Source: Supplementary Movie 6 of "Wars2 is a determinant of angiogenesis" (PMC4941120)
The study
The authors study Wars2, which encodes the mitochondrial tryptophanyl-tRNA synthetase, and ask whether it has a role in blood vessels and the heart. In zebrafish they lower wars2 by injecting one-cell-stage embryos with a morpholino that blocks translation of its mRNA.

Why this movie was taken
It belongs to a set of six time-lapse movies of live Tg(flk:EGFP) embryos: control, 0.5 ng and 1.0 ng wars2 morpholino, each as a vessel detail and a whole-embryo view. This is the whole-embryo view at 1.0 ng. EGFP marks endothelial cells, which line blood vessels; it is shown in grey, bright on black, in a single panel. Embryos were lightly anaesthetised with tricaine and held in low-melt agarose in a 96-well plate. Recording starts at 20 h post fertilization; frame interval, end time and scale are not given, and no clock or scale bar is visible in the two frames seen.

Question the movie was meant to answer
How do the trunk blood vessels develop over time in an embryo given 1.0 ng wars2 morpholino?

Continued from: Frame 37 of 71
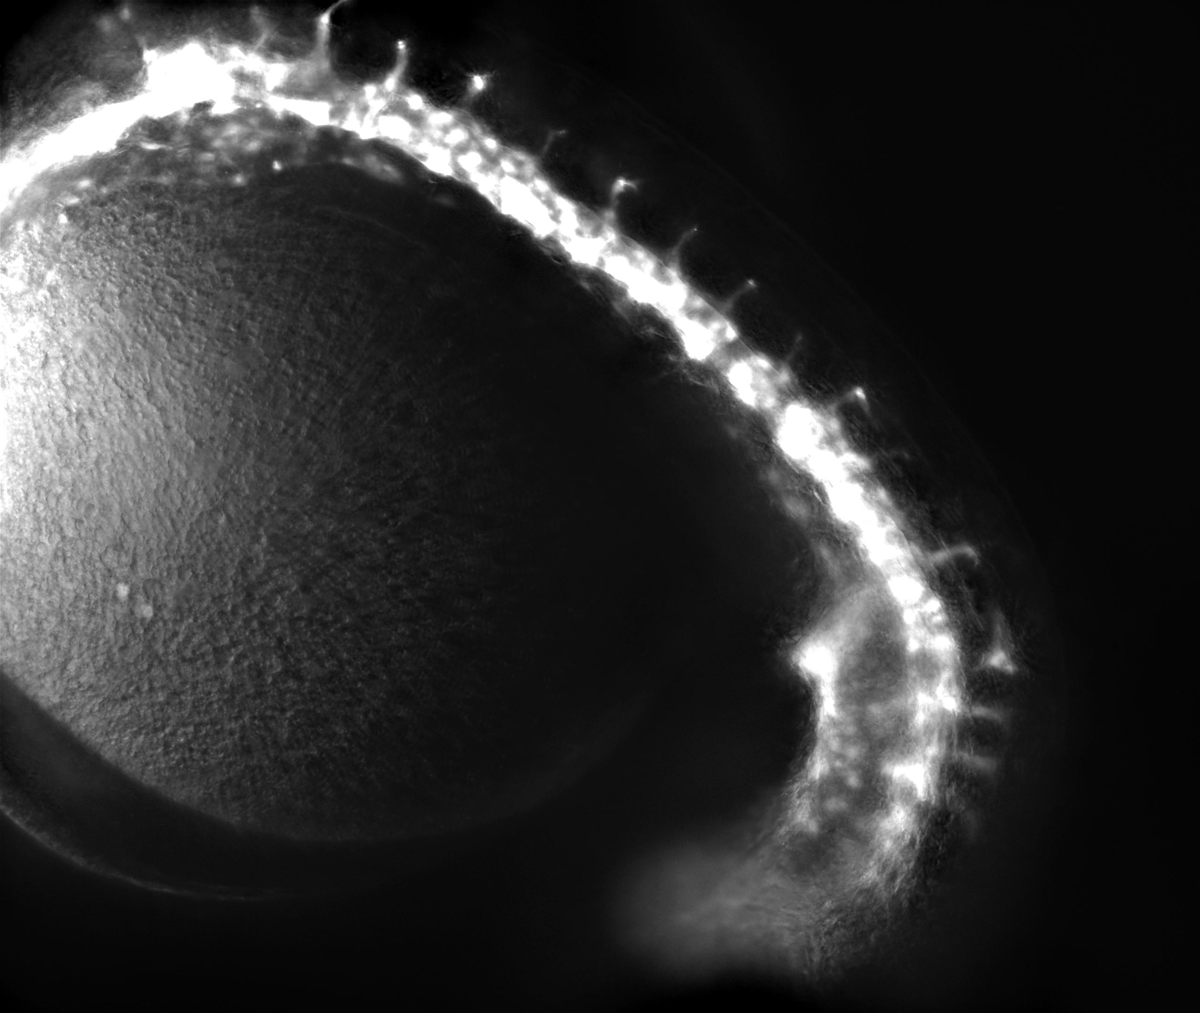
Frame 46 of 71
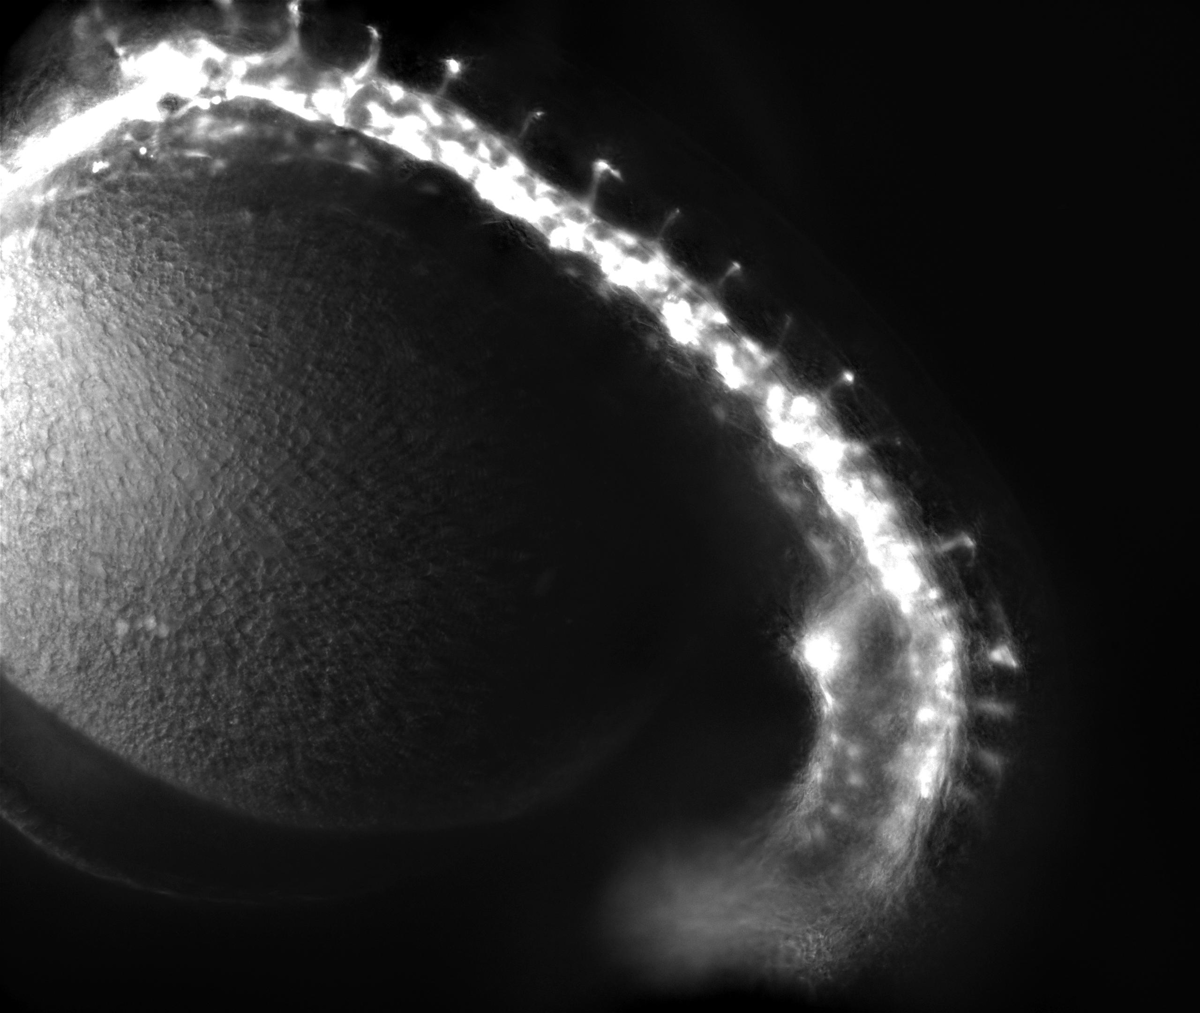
Elongation of the intersegmental sprouts has effectively stopped, although their tip cells still look alive and active. Mid-trunk stalks keep the height they had reached, less than halfway from cord to dorsal margin. The hooked sprout's tip spreads to both sides, and the late sprout behind the third brightens at its end, which supports a real delayed sprout. The third keeps its bulbous end. No neighbouring sprouts visibly join. The tail's branched tip has become more compact and its neighbours fainter, through retraction or focus.

In other knockdowns, such as nr2f1a, sprouts also stall at mid-somite, with too few cells per sprout (PMC4144922). Weak tip-cell migration or a limited supply of new stalk cells could explain the halt here, and so could general toxicity.

Dark gaps are visible within the anterior cord, and round unlabelled spaces appear in the bright mass near the head. These may be early lumens or unlabelled cells, but no flow is visible.

Small round cells appear and shift position beneath the endothelium near the head, and the pair on the yolk becomes three, by division or arrival. Their mobility fits early macrophages, though blood cells remain possible.

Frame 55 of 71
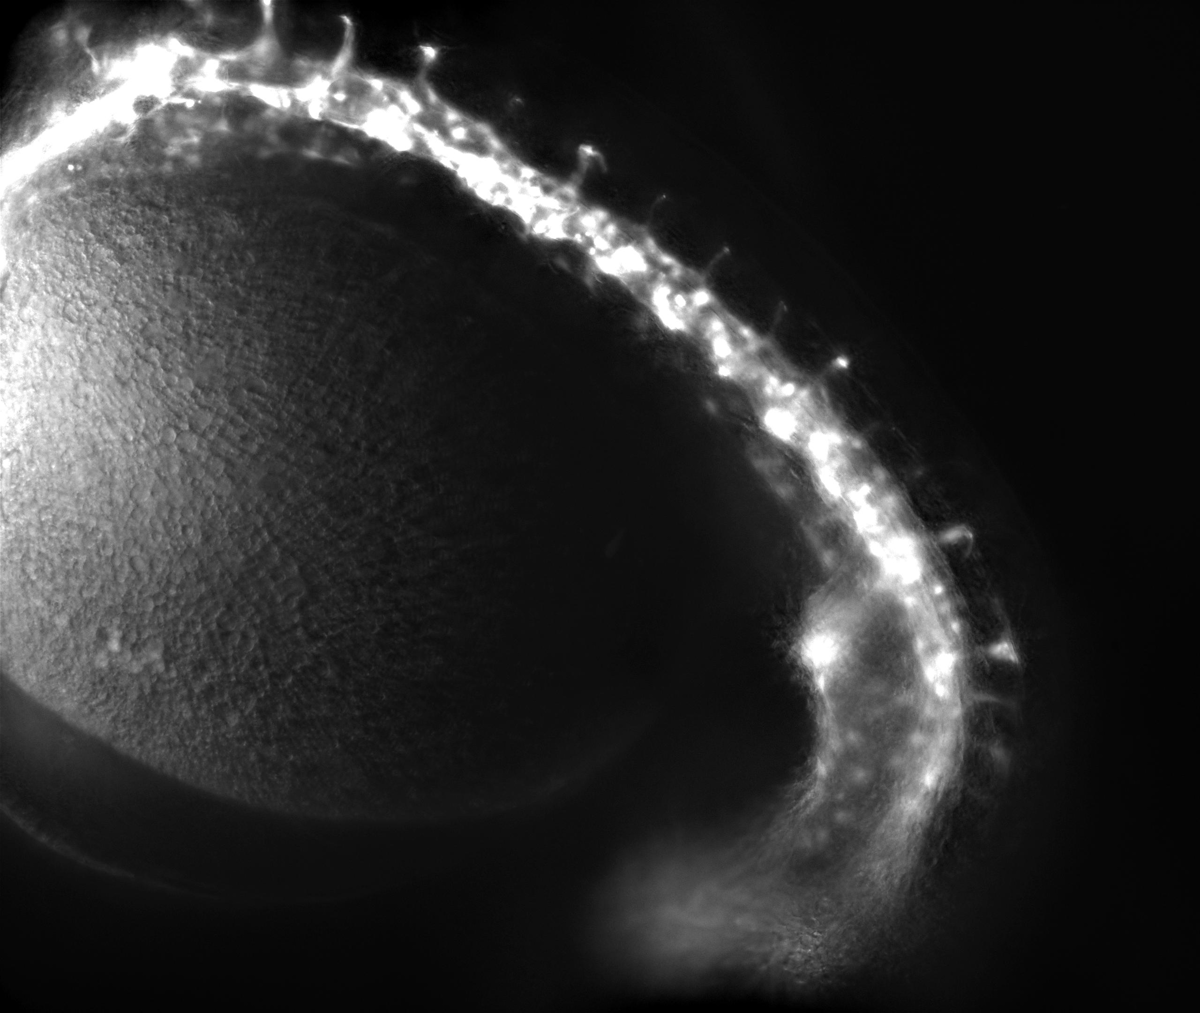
The intersegmental sprouts stay stalled, and some are now weakening. The third sprout's stalk thickens at its base but does not lengthen, and the mid-trunk tip cell keeps its branched, hooked end. Between them, the late sprout's stalk has faded so that mainly a dot at its tip remains. Thin stalks behind the hooked sprout also dim, by more than the cord does, so they may be thinning or losing their cells, although a focus change could add to this. The foremost sprout now runs out of the recorded field, so its final length cannot be judged. The tail's compact branched tip remains, but no neighbours clearly connect. Stabilising or extending sprouts seems harder than starting them.

Along the mid and posterior trunk, saturated masses resolve into separate rounded cells beside a dimmer, smoother dorsal band. This largely reflects falling EGFP brightness, so it is weak evidence for remodelling. The band could be the aorta above ventral vein and blood precursors, which may retain EGFP from a shared progenitor. I see no clear continuous lumen or flow.

On the yolk, the three round cells have become a larger, looser, dimmer cluster, consistent with cells arriving by migration.

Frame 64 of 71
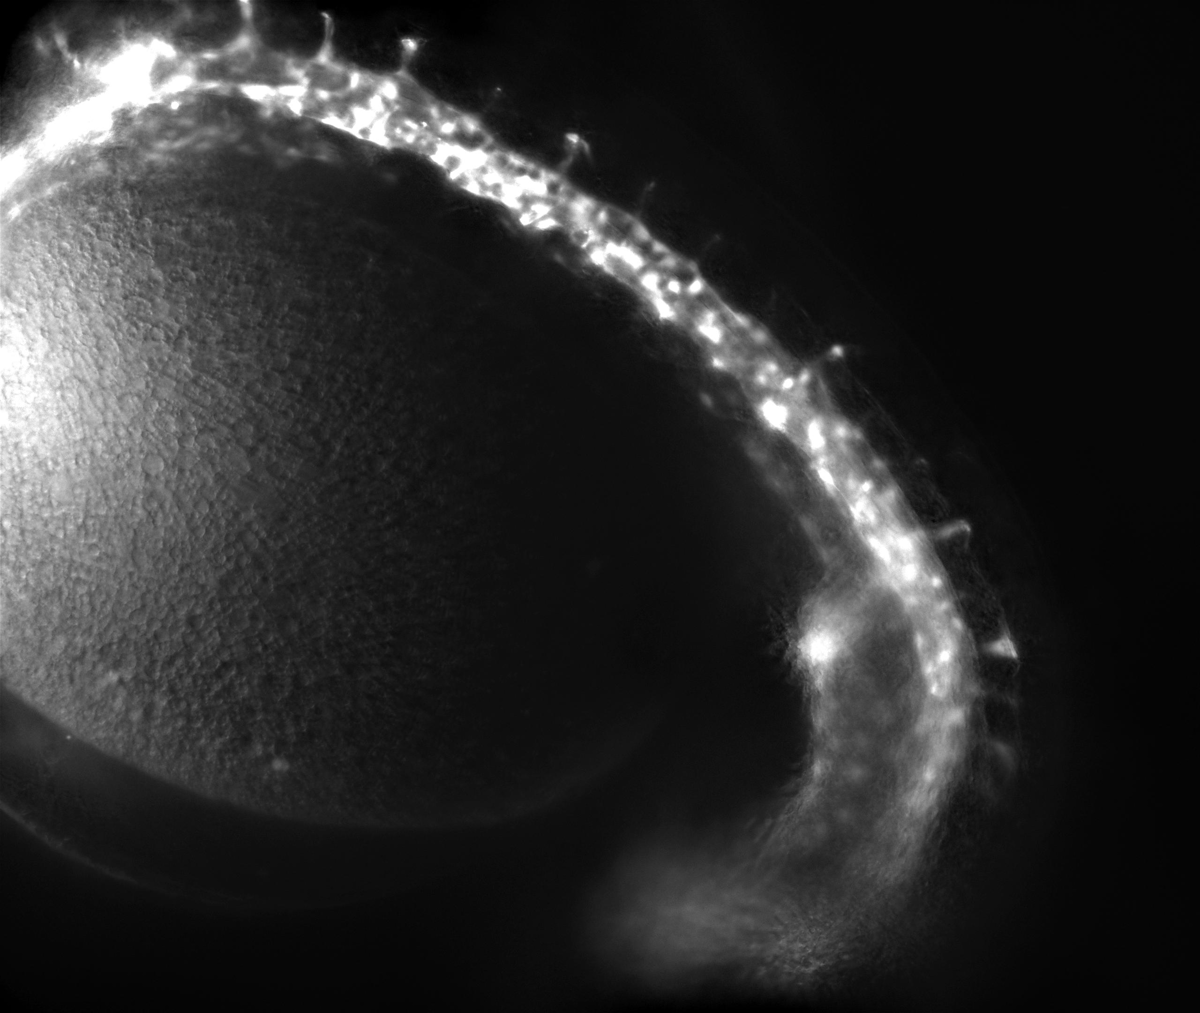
The intersegmental sprouts stay short, and the difference between robust and weak ones grows. The third sprout's tip widens into a fork, and the mid-trunk tip stays branched, so these tip cells still remodel without advancing. Behind the hooked sprout, the first fine process persists faintly while the next two fade almost to background. Farther back, a sprout's base brightens beneath its tip, perhaps a second cell entering the stalk. No neighbours clearly join. Continued tip activity without outgrowth suggests that support for elongation is limiting, while the fading suggests that thin sprouts are not maintained, though focus and bleaching could exaggerate it.

In the trunk cord, a lattice of distinct bright cells around darker gaps is easier to see beneath a smooth dorsal edge. EGFP is dimming overall, and this alone would unmask cells that were saturated before, so I cannot tell how much the vessel walls are changing. The brightest cells largely keep their places and show no obvious fragmentation, which argues against widespread death. It also suggests they are anchored rather than circulating, but the gaps cannot be called lumens.

On the yolk, the cell cluster loosens and a bright cell appears farther ventrally, consistent with migration or passive carriage.

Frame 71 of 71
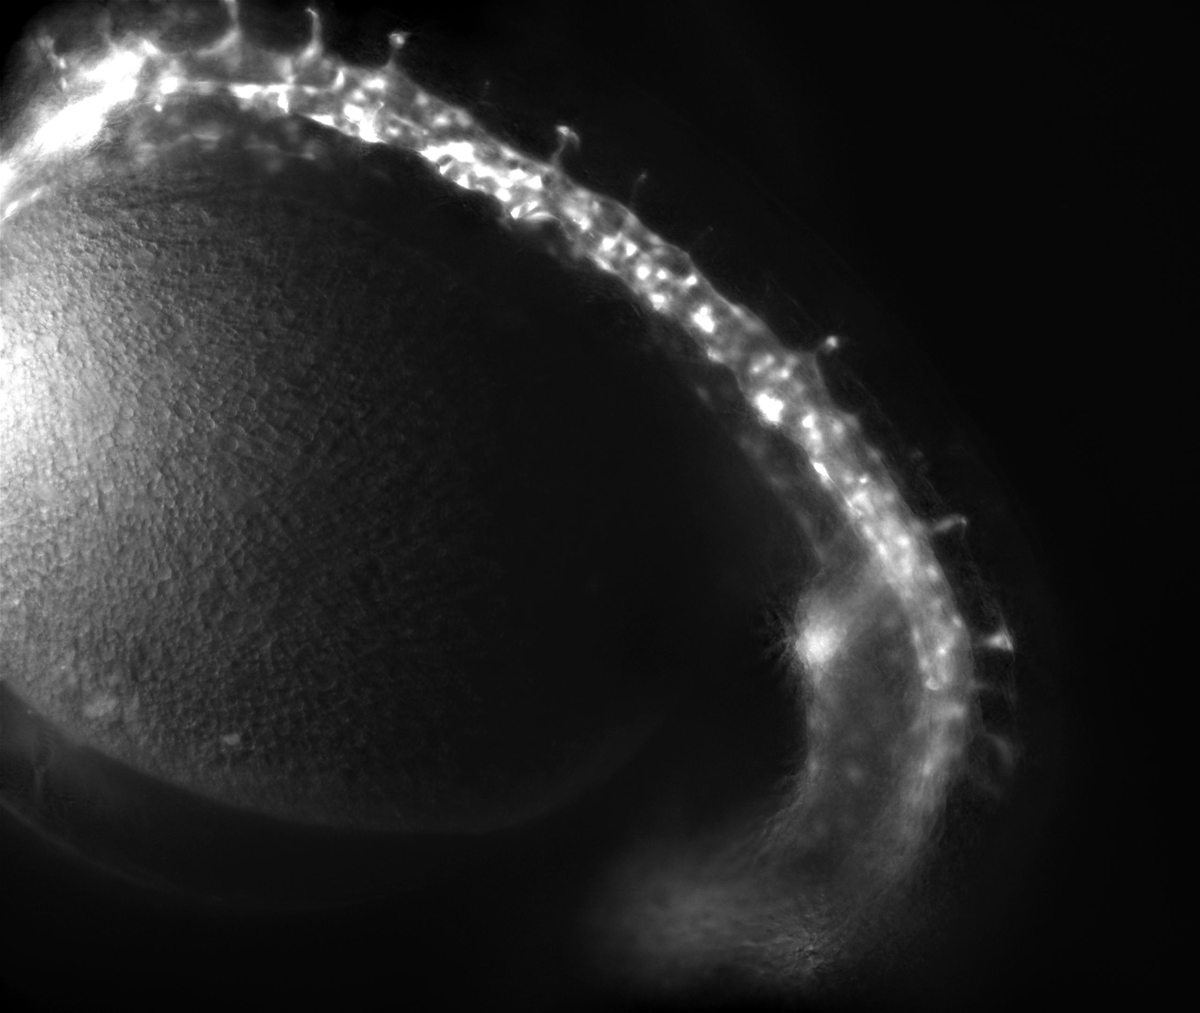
The intersegmental sprouts end the movie stalled: the robust ones keep their positions and nearly their lengths, and none clearly meets a neighbour to form a dorsal longitudinal vessel. The third sprout's fork has largely drawn back into a compact tip, while the mid-trunk tip stays branched. The late sprout and the farther fine processes are almost gone from view. Sprouts stand no taller than those the control had by about frame 14, and they have held there since about frame 37. A uniform delay would let them keep growing, so this is arrested outgrowth, although a general halt in development or toxicity is not excluded. Sprout spacing is largely intact, initiation late and elongation poor. Limited mitochondrial energy is one possible cause.

In the axial cord, a smoother dorsal edge and distinct bright cells persist as EGFP keeps dimming. This is not clear wall formation, and no flow is visible.

One round cell on the yolk moved tailward, appeared once as a straight, even streak, then returned past its starting point. The streak suggests rapid movement during the exposure, so the cell may be carried by fluid, although an early macrophage stretching as it crawls remains possible. Other cells are clustered there again.

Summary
Trunk vessels form when angioblasts assemble into an axial artery and vein. In normal embryos, aortic tip cells then sprout between somites and join dorsally, starting at about 30-32 h post fertilization (PMC8977097). Here the flk:EGFP endothelium begins at about 20 h as a nearly continuous cord without sprouts (frame 1), when the control already has several. The frame interval is unknown, so later times are frame numbers; a recording break between frames 13 and 14 makes that step unreliable.

Sprouts appear anteriorly by frame 7, along the trunk by frames 13–14 and in the tail by frame 20. They lengthen into thin stalks by frame 28, and one empty segment fills late, by frames 32–37. From about frame 37 mid-trunk sprouts gain no height. They reach about 40-45% of the distance from cord to dorsal margin, although their tips fork, bend and compact. Several fine processes then fade. No clear dorsal longitudinal vessel has formed by frame 71, although faint strands at the tail tips leave contact there uncertain.

In the axial cord, bright cells become distinct beneath a smoother dorsal edge (frames 55–71), but this largely follows dimming of a saturated EGFP signal. Artery-vein separation and flow remain unproven. Wars2 charges mitochondrial tRNA, so limited respiration is one possible cause, which this movie does not test.

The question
With 1.0 ng wars2 morpholino, the trunk endothelium assembles an axial cord and starts roughly segmental sprouts in head-to-tail order, but late, and most stop less than halfway. The control of the same series, under the same light anaesthesia, begins joining sprouts dorsally by frames 21–29 and has a dorsal vessel along much of the trunk by frame 38. Because the sprouts plateau rather than follow the control later, simple delay does not explain the result.

The foremost sprout leaves the field at about frame 48, so its fate is unknown. One embryo per condition, without rescue, cannot separate a specific Wars2 effect from toxicity or general arrest; the yolk also stays rounder than in the control. The dose labels of two companion movies look swapped, because the one listed as a 0.5 ng whole-embryo view shows this same embryo closer up.

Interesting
1. Sprouts with bright, bulky tips persist, while thin stalks lose more than half of their signal between frames 46 and 71 and the cord loses only about a third. Sprouts may need a cell body in the stalk to survive. I am fairly sure of the fading, but focus could contribute. Confocal stacks with a nuclear endothelial reporter would count cells and show any retraction.

2. Mid-trunk sprouts stop at similar heights, near mid-somite. Sprouts short of cells stall there in nr2f1a morphants (PMC4144922), so too few cells per sprout is a possible explanation. I am sure of the height, not the cause. Counting endothelial nuclei and divisions, with mRNA rescue, would test it.

3. Bright, compact cells remain packed within the axial cord (frames 55–71). They may be blood precursors retaining EGFP, or endothelium that has not opened a lumen. I am sure of the pattern, but not of their identity. A gata1 reporter, artery and vein markers, and microangiography would distinguish these.

